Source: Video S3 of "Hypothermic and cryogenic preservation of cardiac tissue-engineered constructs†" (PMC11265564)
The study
The authors build heart-tissue constructs from human iPSC-derived cardiomyocytes (about 90%) and human fetal cardiac fibroblasts (about 10%) in a gelatin-collagen hydrogel, supported by a printed polycaprolactone scaffold of hexagons with 400 µm sides. They store 7-day-old constructs cold or frozen for three days, rewarm them and test survival and function.

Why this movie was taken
It belongs to the beating-rate recordings comparing unpreserved, cold-stored and frozen constructs. This one is probably a slowly frozen construct (−1 °C per minute to −80 °C, then −196 °C; Video S4 would be fast freezing), labelled D7+4, i.e. 4 days of culture after rewarming. Single bright-field view, no fluorescent marker, camera on a microscope, on a warm plate at 37 °C. The methods give 20 s per recording. No clock or scale bar is visible.

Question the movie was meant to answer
Is there any contraction in the construct after storage and rewarming, and if so, where, how often and how coordinated is it?

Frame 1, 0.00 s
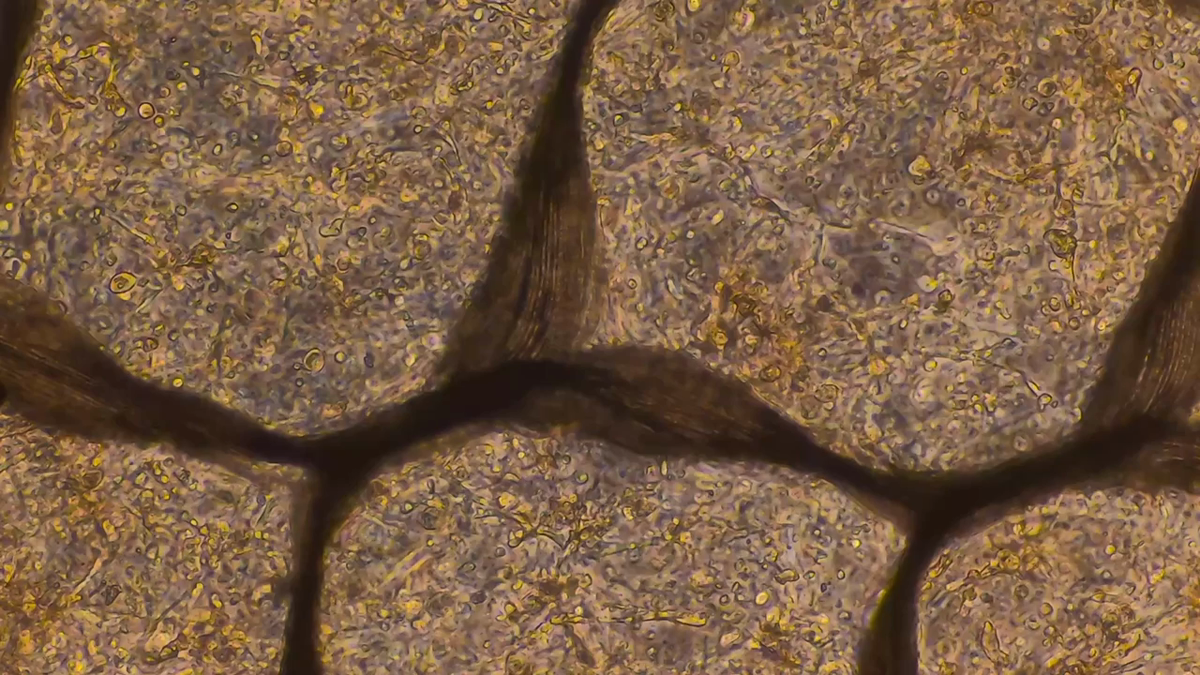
This construct is a small piece of engineered heart muscle: iPSC-derived cardiomyocytes and a minority of cardiac fibroblasts share a gelatin-collagen gel, held in the hexagonal pores of a polycaprolactone scaffold. The dark walls are that polymer, its stacked fibres visible where a wall leans over, and they give the soft tissue something to pull against.

In healthy cardiomyocytes of this type, spontaneous depolarisation opens L-type calcium channels, the sarcoplasmic reticulum releases more calcium, and sarcomeres shorten. Gap junctions pass the excitation on, so a well-coupled sheet beats as one, while fibroblasts maintain and remodel the matrix. Freezing threatens each step: ice and osmotic stress can rupture membranes, and lost cells or junctions can break the conducting path. Movement here will therefore test whether excitation, contraction and coupling survived or recovered after rewarming.

The tissue still fills every pore in view. Spindle-shaped and branched cells, some probably fibroblasts, lie among many small, round, refractile bodies, which could be unspread cells, dead cells or debris. Spread cells suggest that some kept or regained attachment to the matrix, but without a viability marker shape cannot prove they are alive. A single frame also cannot show beating, so contractile state remains open.

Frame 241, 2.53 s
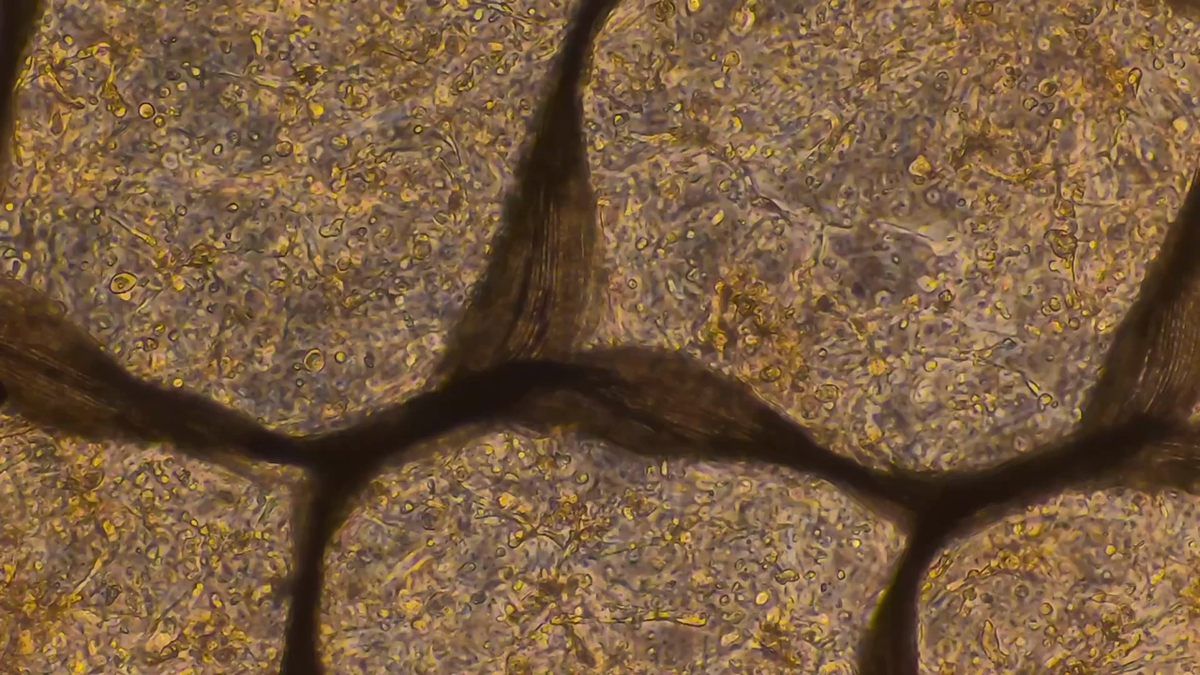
The construct is already beating, but only in small separate patches, each with its own rhythm. In the pore beyond the three-way wall junction a curved, spindle-shaped cell shortens and re-lengthens; in the pore holding the dense cluster, the cluster, a hooked strand in mid-pore and a strip against the leaning wall each twitch, and patches in the other pores do too. Rhythmic shortening marks these cells as probable cardiomyocytes whose excitation and sarcomeres work. Most tissue around them, including the fan-shaped cell, stays still.

At about 1.2 s every patch slows by the same factor, close to four: the spindle cell goes from beats 0.3 s apart to one every 1.1 s. Unconnected cells wouldn't change together by one ratio, so this is almost certainly a change in recording or playback speed, not physiology. Rates here therefore follow the movie's time and may not be true rates; their order and ratios are safer.

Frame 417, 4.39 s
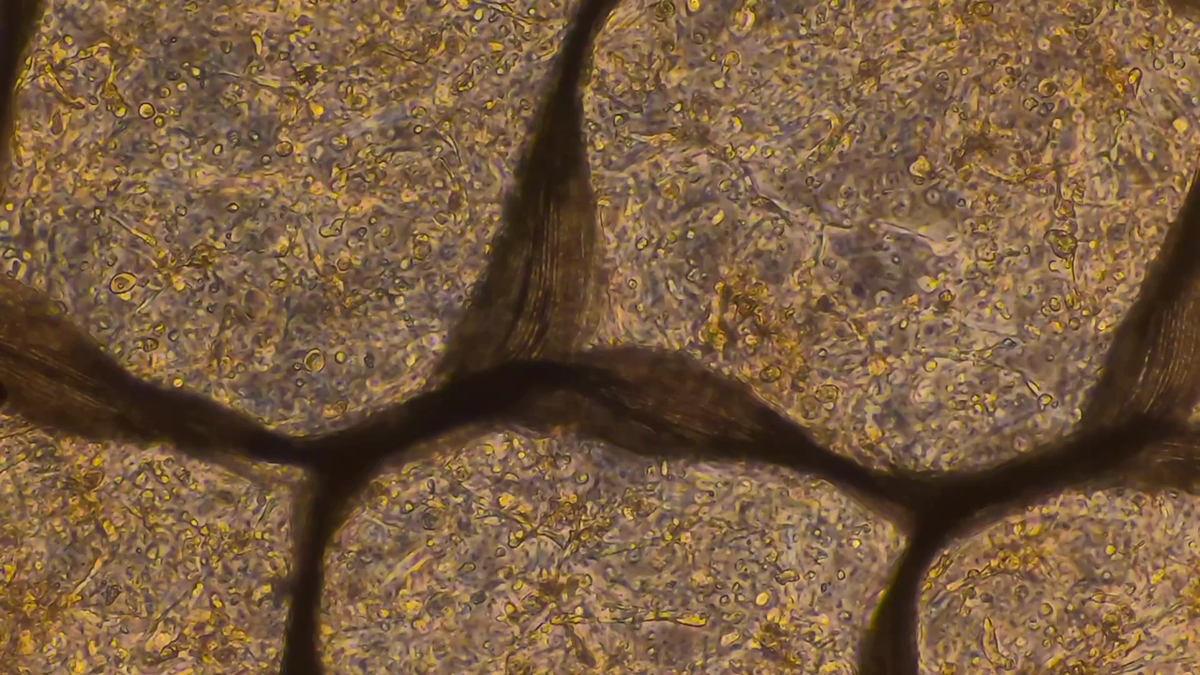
Every active patch beats at least once over these 1.9 s, and the patches don't beat as one. The hooked strand in mid-pore shortens at about 2.9 s, the dense cluster at 3.5 s and the strip against the leaning wall at 4.3 s, although all three share one pore. In the pore beyond the junction the spindle cell beats at 3.4 s.

The fastest group, buried in the middle of the pore across the leaning wall, beats about once a second, while a slender rod-like cell in that same pore beats once in this whole stretch. Such a spread is what independent pacemakers would produce. In other work isolated human iPSC-derived cardiomyocytes beat at 12 to 66 per minute (PMC3984432), so cells firing without a common driver naturally differ. The movie shows shortening only; the action potentials and calcium release behind it are inferred.

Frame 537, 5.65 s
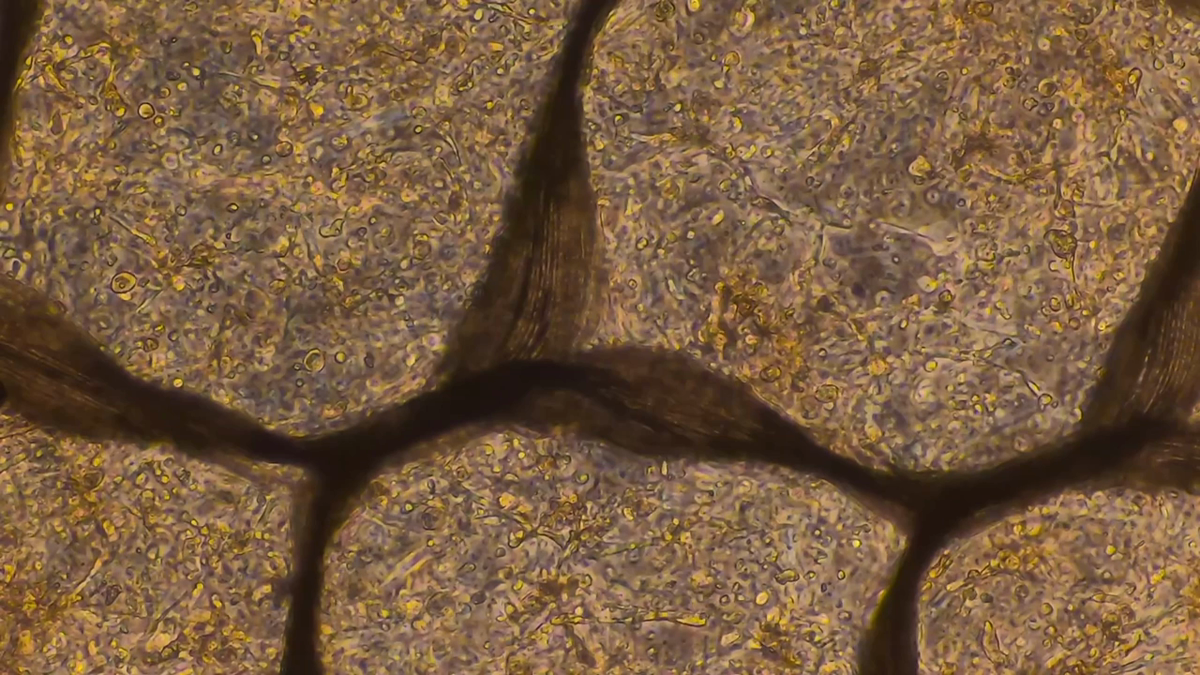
The patches keep beating out of step while the scaffold stays still. The spindle cell beyond the junction shortens twice, the hooked strand and the dense cluster once each, and in the pore across the leaning wall the rod-like cell pulls its free end inward at about 5.5 s. The strip against the leaning wall happens to be silent.

The pull stays local. Close neighbours of an active cell are tugged and return, but the fan-shaped cell, the tailed rounded cell and the polymer hold their places. A single cell's force probably dies away within a few cell lengths of soft gel, and muscle anchored to stiff polymer can shorten little overall, so scattered beats add up to no visible contraction of the whole construct. Tissue-level stillness here is a poor guide to whether individual cardiomyocytes work.

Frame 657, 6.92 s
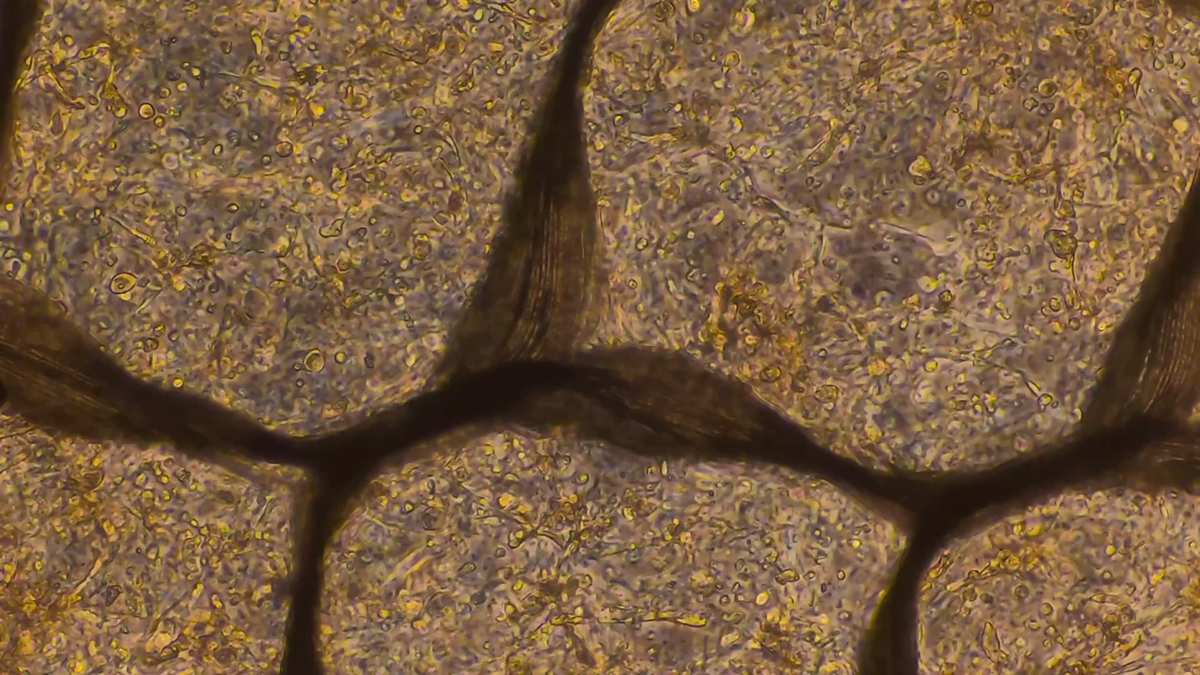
The construct beats as many small units rather than one tissue. In the cluster's pore the small bright cell far from the wall twitches at about 5.8 s, a compact cell between cluster and mid-pore at 6.0 s, the strip by the leaning wall at 6.1 s, the cluster at 6.2 s and the hooked strand at 6.4 s. With different periods, these close timings are mostly passing alignments, not a wave.

Coupling does hold over short distances. In the pore across the leaning wall, several spots of one buried group move together about once a second, as do the parts of the cluster. That fits gap-junction coupling, one long cell, or neighbours dragged mechanically; movement alone can't separate these. Over longer distances rhythms diverge, so excitation is probably not spreading across the pore: cells may have lost junctions, or lie too far apart in the gel to have formed them.

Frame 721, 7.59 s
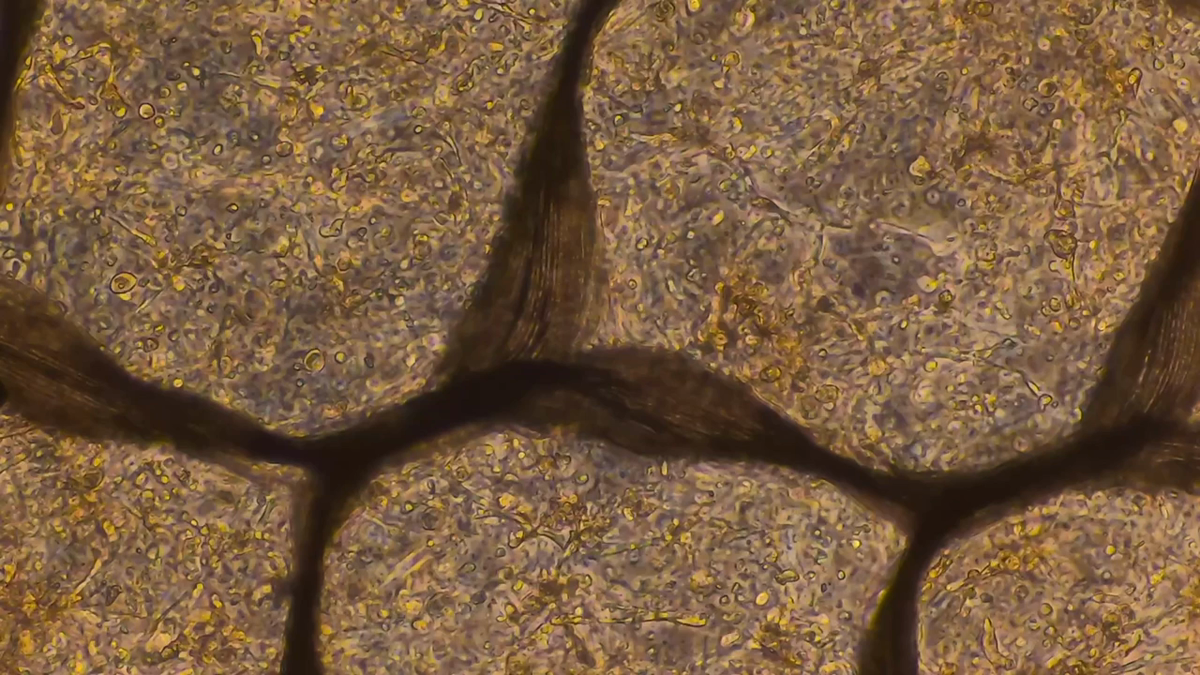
Several patches contract in these 0.7 s. The large oval cell near the polymer, in the pore across the leaning wall, starts at about 7.0 s and the buried group there at 7.25 s; the small bright cell in the cluster's pore follows at 7.2 s by its own clock. Meanwhile the spindle cell beyond the junction, which shortened just before, relaxes.

Each active cell shortens quickly and lengthens more slowly. In cardiomyocytes that asymmetry comes from rapid calcium release from the sarcoplasmic reticulum, followed by slower removal through SERCA and the sodium-calcium exchanger. Seeing both phases suggests that release and clearance work in these cells, although calcium itself isn't measured. The branching processes and rounded bodies that stay still could be fibroblasts, dead cells or cardiomyocytes that aren't contracting.

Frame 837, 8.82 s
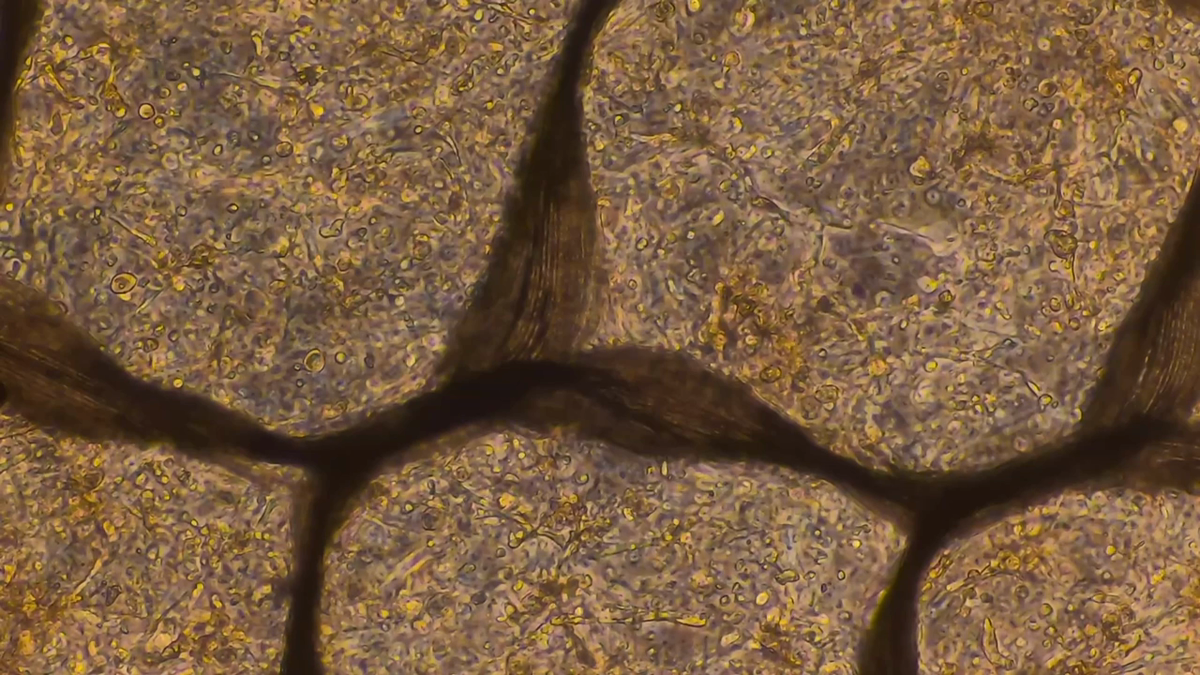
The active cells contract and relax fully over these 1.2 s. The dense cluster beats at about 7.6 s, the strip against the leaning wall and the spindle cell beyond the junction at 7.9 s, the rod-like cell at 8.1 s and the hooked strand at 8.2 s. The long thin process and fan-shaped cell near them stay put.

The spindle cell gives the clearest measure of work: its two ends draw together by about a tenth of its length and part again. Return to the same resting length each time argues against contracture in that cell, in which calcium overload or ATP loss would hold sarcomeres short. Tissue still reaches the polymer in every pore, so there is no construct-wide contracture either. Some still, rounded cells could be hypercontracted, dead or simply unspread; shape doesn't distinguish these.

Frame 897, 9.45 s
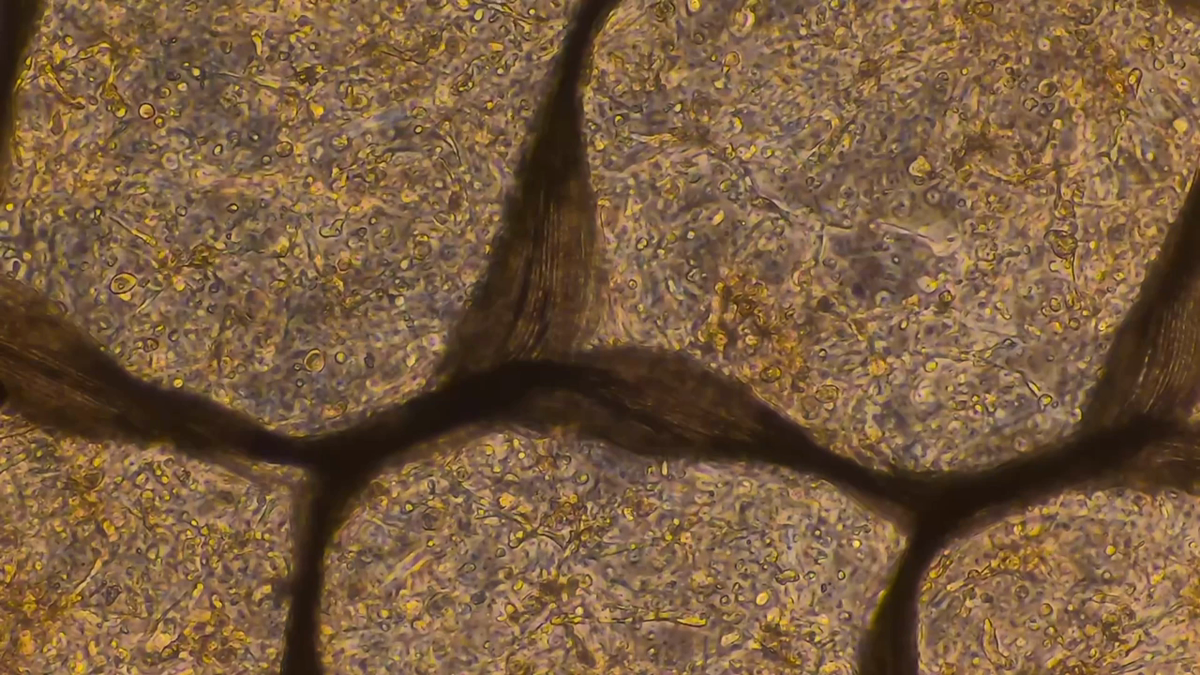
Fewer patches happen to fire in these 0.6 s. The dense cluster and the spindle cell beyond the junction both contract at about 9.0 s, by chance together; the compact cell between cluster and mid-pore follows at 9.3 s, as does the buried group across the leaning wall. The rod-like cell and the hooked strand are at rest.

Not all stillness means the same thing. A slow cardiomyocyte between beats looks as quiet as a fibroblast, which usually reshapes over minutes to hours, or as a dead cell. Over repeated seconds the beating cells stand out, yet they occupy only a small share of the tissue, roughly one part in twenty. The rest may include many cardiomyocytes that are silent or lost, since these were about 90% of the cells put into the gel.

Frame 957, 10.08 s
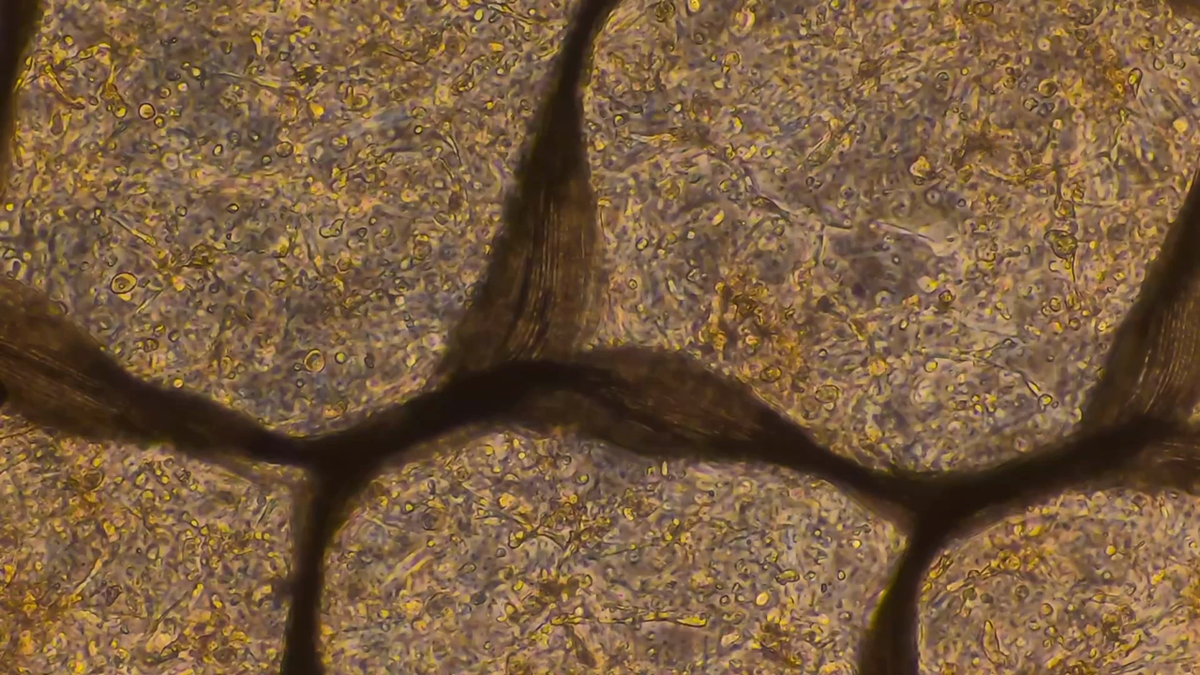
Beating continues in scattered cells. The strip against the leaning wall contracts at about 9.65 s, the large oval cell across that wall at 9.7 s, and the hooked strand and small bright cell in the cluster's pore at 10.0 s, when the spindle cell beyond the junction is also starting again. The fan-shaped cell and the thin processes near the polymer don't move.

This tissue was slowly frozen and then cultured for four days. In other work, human iPSC-derived cardiomyocytes cooled in suspension at -1 °C per minute gave about half the recovery after replating, yet survivors kept near-normal action potentials and contraction (PMC7611364). A few working cells among many still ones fits that pattern: freezing may remove cells more than it weakens survivors. That is a guess here, because cells embedded in gel freeze differently and the movie counts neither live nor dead cells.

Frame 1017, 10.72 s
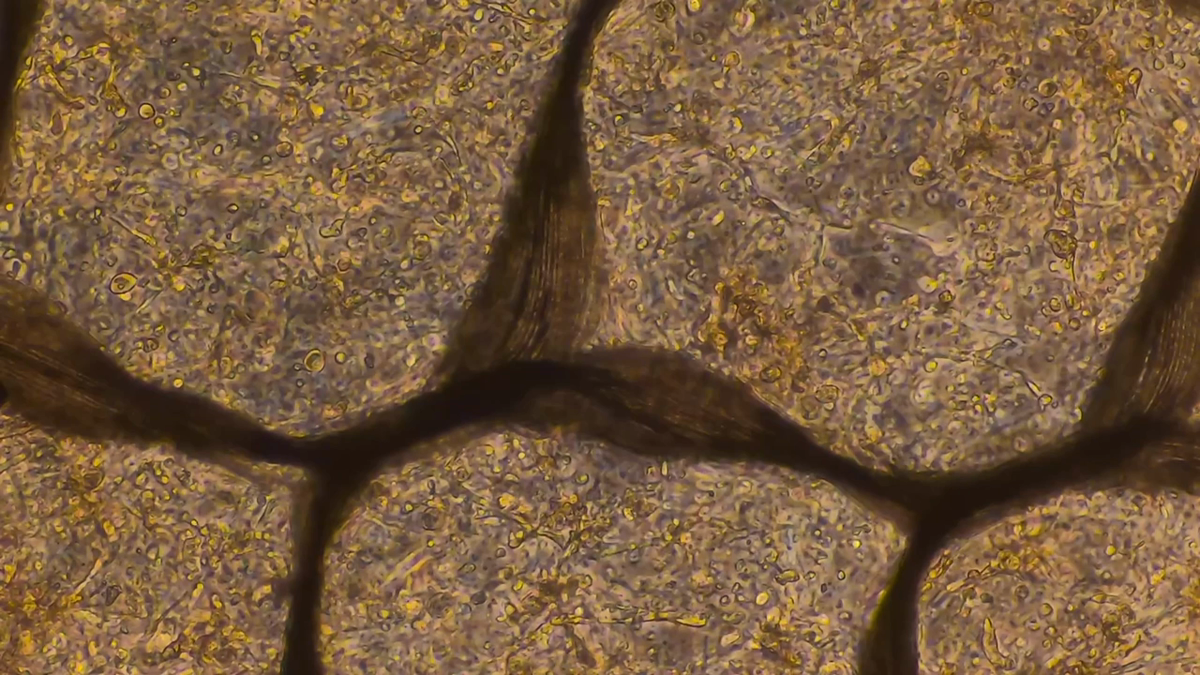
The dense cluster contracts at about 10.3 s, together by coincidence with the buried group across the leaning wall and a rounded cell in the pore across the polymer from the cluster. Elsewhere most patches rest, and the branched cells near the scaffold stay still.

The cluster's regularity says what kind of beating this is. Its last several beats came about 1.36 s apart, varying by only a few per cent. Spontaneous calcium waves in overloaded cells tend to be irregular and to ripple along a cell, whereas here each patch shortens as a unit at steady intervals. Pacemaker-driven action potentials that trigger calcium release are therefore the better explanation for the regular patches. The slowest patches vary more, so wave-like or intermittent activity remains possible in those; only calcium imaging would show it.

